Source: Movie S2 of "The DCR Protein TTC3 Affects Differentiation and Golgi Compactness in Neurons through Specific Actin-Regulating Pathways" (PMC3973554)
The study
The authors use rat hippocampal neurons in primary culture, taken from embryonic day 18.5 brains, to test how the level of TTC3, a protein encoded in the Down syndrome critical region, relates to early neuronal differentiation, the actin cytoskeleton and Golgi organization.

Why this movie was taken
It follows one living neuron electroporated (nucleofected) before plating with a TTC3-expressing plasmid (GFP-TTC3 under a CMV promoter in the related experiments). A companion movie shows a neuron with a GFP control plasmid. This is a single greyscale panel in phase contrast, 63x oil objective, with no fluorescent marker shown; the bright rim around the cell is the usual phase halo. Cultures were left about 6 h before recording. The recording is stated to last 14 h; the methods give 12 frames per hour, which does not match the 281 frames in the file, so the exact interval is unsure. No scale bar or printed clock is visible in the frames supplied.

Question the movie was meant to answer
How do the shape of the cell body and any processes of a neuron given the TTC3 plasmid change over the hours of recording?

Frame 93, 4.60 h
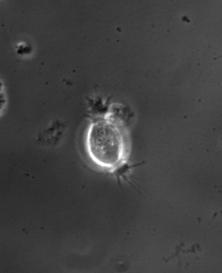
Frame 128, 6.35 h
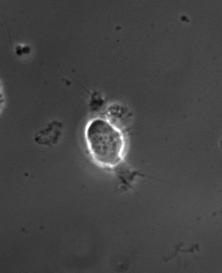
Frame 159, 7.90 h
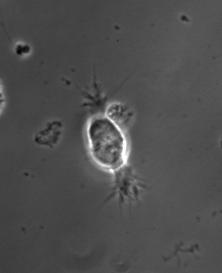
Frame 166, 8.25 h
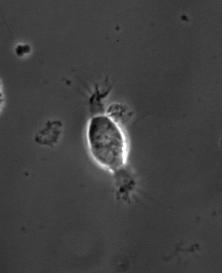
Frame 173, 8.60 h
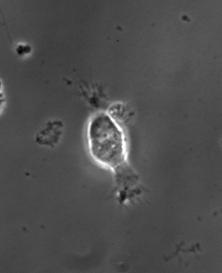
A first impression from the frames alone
Soma edge jumps into the gap behind the upper tuft, then slips back toward the lower pole: nucleokinesis-like shuttling in a neuron that fails to make a neurite. Seen: at 5.20-5.60 h the upper tuft stands off from the soma. By 6.80-7.60 h the soma's upper edge and its smooth dark zone (probable nucleus) have moved up and nearly closed the gap. At 7.60-7.90 h the upper edge drops back and the lower end moves down, while the fixed debris beside the cell stays put, so this is not stage drift. The shallow waist relaxes during the same step. Known: in migrating neurons a leading process advances first and the nucleus follows in saltatory steps using myosin and microtubules. Inference: two opposed adherent tufts may pull on one soma, so force goes into moving the cell body instead of lengthening a shaft. That would be a different reading from simple retraction. Focus changes could exaggerate the edge movement.

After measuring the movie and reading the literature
Cell body rocks between its two ends
One young nerve cell first stretched its body toward one end and later slid slightly toward the other and mostly back, but the one control cell filmed, which grew normal long processes, rocked by at least as much, so this rocking alone does not explain the failure to grow them.

The claim that soma shuttling marks a neuron unable to make a neurite fails in the only control available: 1 of 1 GFP cells, with long neurites, shuttles at least as much. Nuclear identity, force and myosin dependence could not be tested, and there is one cell per condition.

The movement itself is real, but has two different parts. In the first (frames 105-140) the upper edge rises about 15 px, roughly 3 um, while the lower edge stays within 0.5 px. Texture in the upper part rises but the lower lobe does not. The soma is lengthening at one end and not shifting bodily. Some of what the reader saw is optical: debris contrast and the soma interior change abruptly at frames 116-120, just when the dark zone, called a probable nucleus, first appears. A nucleolus-like dot in that lobe is visible only much later.

In the second part (frames 152-160, one event) both edges go down by about 4 px and interior texture moves 3-4 px while fixed debris stays put. The waist relaxes. This is a true slide of the whole soma, mostly undone by frame 175.

In the GFP cell the soma slides toward the lower process and returns twice before any optical step in that film matters. With one tracker for both films, shifts of 3 px or more over six frames form 6 separate events in the TTC3 cell (frames 101-228) and 9 in the GFP cell (frames 61-215); over the same frames 101-215 the counts of overlapping windows are 16 and 23 of 115. Against my reading, TTC3 events are mostly upward (5 of 6) while GFP events alternate, and I could not measure GFP soma length reliably, so a larger stretch under TTC3 stays open.

The tug-of-war idea also lacks support. The soma moves with the lower tuft in one detrending (0.38, null bound 0.22) but not with faster detrending (0.17 against 0.19) or in frames 175-275 (0.07 against 0.50); slower detrending gives 0.55 against 0.29. It shows no relation to the upper tuft.

The paper reports bipolar cells that fail to elongate neurites. Fig 1C shows the shape change without comment, and Fig 3 shows Rho/ROCK inhibition partly restoring differentiation; neither measures soma position. Soma displacement by process tension and actomyosin is established in migrating neurons.

My reading: soma elongation plus small reversible soma shifts, seen here in both cells, cause untested. Deciding on TTC3 needs many cells and a nuclear dye.

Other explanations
1. Tension between opposed tufts diverts force from shaft elongation (first reader), about 6%. Tests needed: soma-tuft coupling and absence in GFP. Coupling to the lower tuft is not robust: r = 0.38 (null upper bound 0.22) with one detrending, but 0.17 against 0.19 with faster detrending, and 0.07 against 0.50 in frames 175-275; slower detrending gives 0.55 against 0.29. The positive values therefore rest on slow trends and the frames before 175. Upper tuft: 0.06, null -0.35 to 0.38. No clear lag. Absence in GFP fails: GFP shuttles at least as much. For: Fig 3D-F shows Rho or ROCK inhibition partly rescues TTC3 differentiation, so contractility matters for outgrowth, but soma position was not examined.
2. True nucleokinesis (nucleus moving toward a leading process), about 8%. For: the upper lobe carries a nucleolus-like dot in frames 200-228, and upper-lobe texture rises about 5 px in frames 130-140 while the lower lobe stays. Against: nucleus not securely identified at 105-161, phase 2 moves the whole soma, and there is no sustained migration.
3. Focus or halo artefact only, about 5%. For: real optical step at 116-120. Against: texture moves with debris fixed and sharp at 154-160.
4. Something else, about 3%. Stage drift is excluded by fixed debris. Push by the attached rounded cell is unlikely (it moves about 1 px in phase 2).

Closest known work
Nearest: PMC7490296 (passages opened), review of saltatory neuronal migration: growth-cone traction, process tension, reduced rear adhesion, actomyosin and dynein translocate the soma. Same: a soma moving toward an adherent process. Differs: directed migrating neurons with net displacement. Left as new: only that small reversible soma shifts of about 1 um can be measured in 1 TTC3 and 1 GFP hippocampal neuron.
PMC11790904 (passages opened): leading-process extension raises membrane tension, then Ca2+ and actomyosin drive soma translocation; olfactory interneurons.
PMC5741660 (passages opened): rat hippocampal neurons, actin waves with myosin-II-dependent growth-cone retraction and no net outgrowth; about neurite tips, not soma displacement.
PMC13538037 (passages opened): soma-initiated actomyosin oscillation drives oscillatory neurite growth; soma shuttling not in the passages read.
PMC4338060 (passages opened): Golgi relocation and dendrite replacement in hippocampal culture; no soma shuttling in the passages found.
PMC3062553 (abstract only): adhesion release and soma translocation.
Searches covered titles and abstracts only.

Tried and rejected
Per-column brightest-halo edges jumped to interior spots late in the film; replaced by a continuity-constrained tracker. Lower-right debris lost its template late and was not used for drift. GFP halo-brightness centroid and GFP halo vertical extent (77 to 29 px with brightness steps) were unreliable, so GFP soma length is not reported. The continuity tracker on the GFP lower edge missed visible dips and jumped after frame 211; interior texture was used instead and recovers the dips seen by eye. GFP fixed-debris match stays 0.79-0.90. Lower-tuft correlation was rejected as evidence because it depends on detrending and time range; upper-tuft correlation was null. Stage drift and duplicate frames were excluded.

